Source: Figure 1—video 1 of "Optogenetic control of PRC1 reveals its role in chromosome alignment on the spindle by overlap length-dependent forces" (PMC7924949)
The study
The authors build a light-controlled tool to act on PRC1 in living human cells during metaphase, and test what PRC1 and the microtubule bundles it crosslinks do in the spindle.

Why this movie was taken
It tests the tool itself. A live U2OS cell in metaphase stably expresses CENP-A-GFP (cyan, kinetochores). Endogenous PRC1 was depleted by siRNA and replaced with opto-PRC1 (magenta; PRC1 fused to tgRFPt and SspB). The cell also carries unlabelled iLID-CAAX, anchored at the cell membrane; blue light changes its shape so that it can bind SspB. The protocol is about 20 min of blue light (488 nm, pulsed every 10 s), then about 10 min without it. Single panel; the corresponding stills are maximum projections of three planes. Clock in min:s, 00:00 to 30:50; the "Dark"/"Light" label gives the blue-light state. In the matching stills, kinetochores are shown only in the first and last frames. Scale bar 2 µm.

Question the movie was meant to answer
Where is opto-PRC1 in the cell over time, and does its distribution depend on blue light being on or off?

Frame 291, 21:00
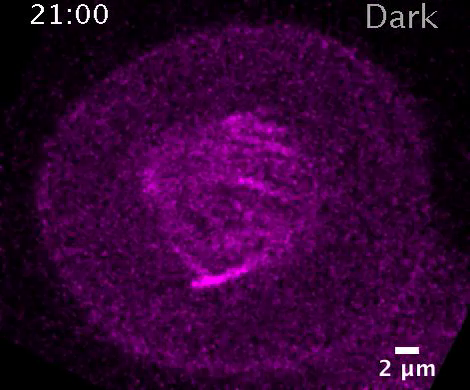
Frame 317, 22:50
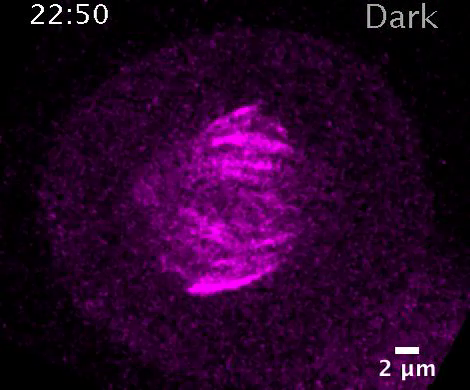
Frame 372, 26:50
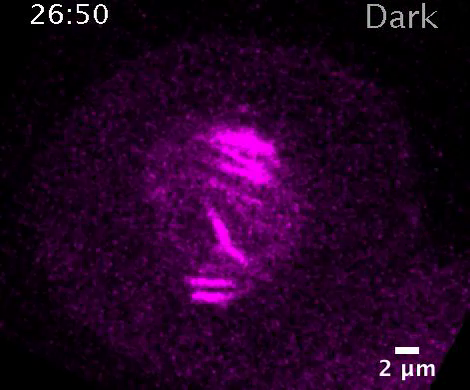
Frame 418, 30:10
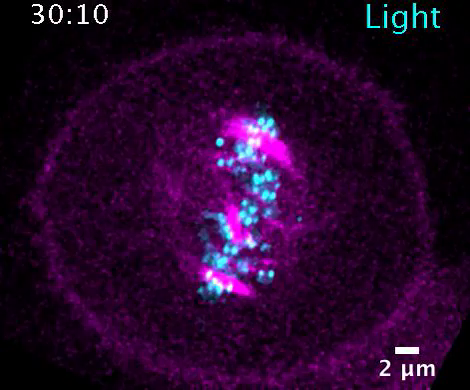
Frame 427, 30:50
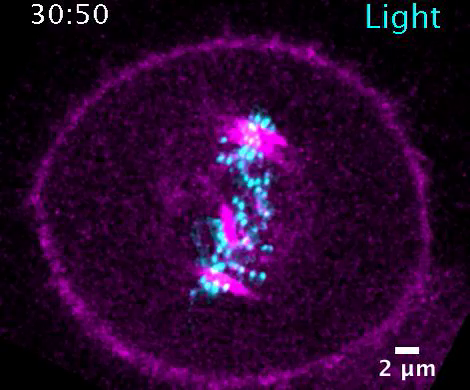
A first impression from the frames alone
Reloaded opto-PRC1 coarsens from many thin bundles into about three thick ones. Seen: at 22:00–23:40 many roughly parallel streaks fill most of the spindle width. By 28:10–29:50 one thick upper bundle, one mid bundle and one lower bundle dominate, with little signal between them. The pre-light cell had several bundles along the plate. Inference: a crosslinker rebinding together may pull neighbouring overlaps together, or compete so that larger overlaps grow at the expense of smaller ones, a ripening-like process. Bundles leaving the three planes could account for part of the loss, but not easily for the thickening of the survivors.

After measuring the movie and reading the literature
Returning PRC1: many streaks become few
In one cell, the crosslinker PRC1 came back after the blue light went off, first marked many thin streaks, and within about six minutes was concentrated in fewer; one neighbouring pair was measured joining, but whether microtubule bundles really fused is untested and other cells do not clearly show it.

The tests that would prove bundles fuse cannot be run here: this cell has no tubulin label, only three projected planes and a clipped display. The one other movie with a return phase does not clearly repeat the pattern, and two of three printed equatorial profiles of returned PRC1 show many peaks.

What is seen is still real in this one cell. When blue light stops, PRC1 returns and by about 23 minutes marks many thin, nearly parallel streaks. About six minutes later there are fewer, more tilted ones. Streaks across the midzone fall from about 7.1 to 4.4 at every threshold tried, and the brightest twentieth of pixels holds 31% of the signal instead of 23%. Dimming accounts for about 40% of the fall, and defocus does not keep bundles this bright.

Thickening is not established. Apparent width rises by a third, but late bundles lie oblique to the measuring line and could look that much wider. The three large survivors do not gain signal between frames 360 and 413: one loses much, one loses some, one is flat.

Merging is measured for one pair of two. The two lowest bundles stay about 1 µm apart, apart from brief closures, until frame 377, then read as one, with a short partial separation and none after frame 409. The upper pair looked joined by eye but still gives two peaks. Another lower bundle fades.

The start of the movie matters. With PRC1 still bound, this cell had about five peaks. The many-streak stage is therefore the unusual one, and what follows is largely a return to the starting number. The paper already reports that PRC1 first spreads through the spindle and then concentrates in the midzone, and that returned bundles are more often misoriented. Retention at stronger overlaps explains much without any bundle moving. Spindle tilt is a serious rival: total signal falls 30% and the spindle haze shortens about 10% from pole to pole.

The closest known work is the prometaphase change from loose PRC1 arrays to bundles, where bundle number rises. Here visible streak number falls in metaphase after reloading. I call it a possible new case of a known kind, in 1 of 1 cell here and 0 of 1 clear repeats. Ripening is not supported; lateral fusion is possible. Counting bundles in full volumes of the paper's other returning cells would decide.

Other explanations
1. Spindle tilt, roll or drift within three planes. FOR: bundles tilt, total signal falls, the PRC1 haze shrinks about 10% along the horizontal pole-to-pole direction (198 px at frame 317 to 179 at 413, bounding box), and the spindle in the other return movie turns in plane from -21 to -46 degrees. My first report read the haze's long dimension as the spindle axis and counted it against tilt; that was wrong. AGAINST: brightest pixels gain share. About 0.3 as the main cause.
2. Affinity sorting with no bundle movement. FOR: the paper's account of return and the fading bundle. AGAINST: the lower pair's closing. About 0.3 as the main cause.
3. Lateral fusion of microtubule bundles. FOR: the lower pair, 1 of 2 candidates. AGAINST: no tubulin, earlier reopenings, no gain of signal. About 0.3.
4. Ordinary metaphase change or raised opto-PRC1 level, unrelated to light. FOR: opto-PRC1 exceeds endogenous PRC1; -iLID and -488 example cells look more compact at 10 min than at 0 min. AGAINST: the -488 example keeps many separate bundles. One still pair each, not counted. About 0.1, and may overlap with the others.
5. Blur, bleaching or display scaling alone. Dimming explains about 40% of the count fall in a one-frame test; blur does not keep bundles bright. Below 0.05.
6. Ripening. No transfer shown and survivors do not gain signal. About 0.07, counted within 3.

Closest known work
PMC9701229 (opened, searched passages) is nearest: PRC1-crosslinked loose arrays coarsen into bundles in prometaphase; the model has crosslinker attraction and chromosome steric repulsion that helps prevent one thick bundle. Same: spread PRC1 becoming concentrated over minutes. Different: normal assembly, where bundle number RISES. Left as new: a fall in visible PRC1 streaks in metaphase after light-controlled reloading, in one cell, mechanism untested.
PMC8500333 (opened, searched passages): PRC1 overlaps compact along the spindle axis in anaphase, within about 5 min, with slowing turnover. Same: compaction. Different: longitudinal, anaphase, no reloading.
PMC6616649 (abstract only): PRC1 and KIF4A form midzone-like bundles in vitro.
PMC7924949 (source, opened): return kinetics and misorientation, no coarsening.

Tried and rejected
Connected-component counts merge early bundles and do not measure number. Hessian ridge counts are noisy: 20 at frame 328, 5 at 383, 10-12 later. Perpendicular span bridges neighbours and was inconclusive; it fell, against thickening. Lower-region integral fell from about 296 to 233 thousand as the pair joined, but the component itself was about flat, so intensity conservation is undecided. The upper-pair merger seen by eye failed the line-profile test. My earlier statements that gaps do not reopen, that the haze argues against tilt, and that thickening is confirmed are withdrawn. The earlier "pre-light" frames 3-10 were within the first 40 s of light; only frame 1 is labelled Dark in the supplied stills.

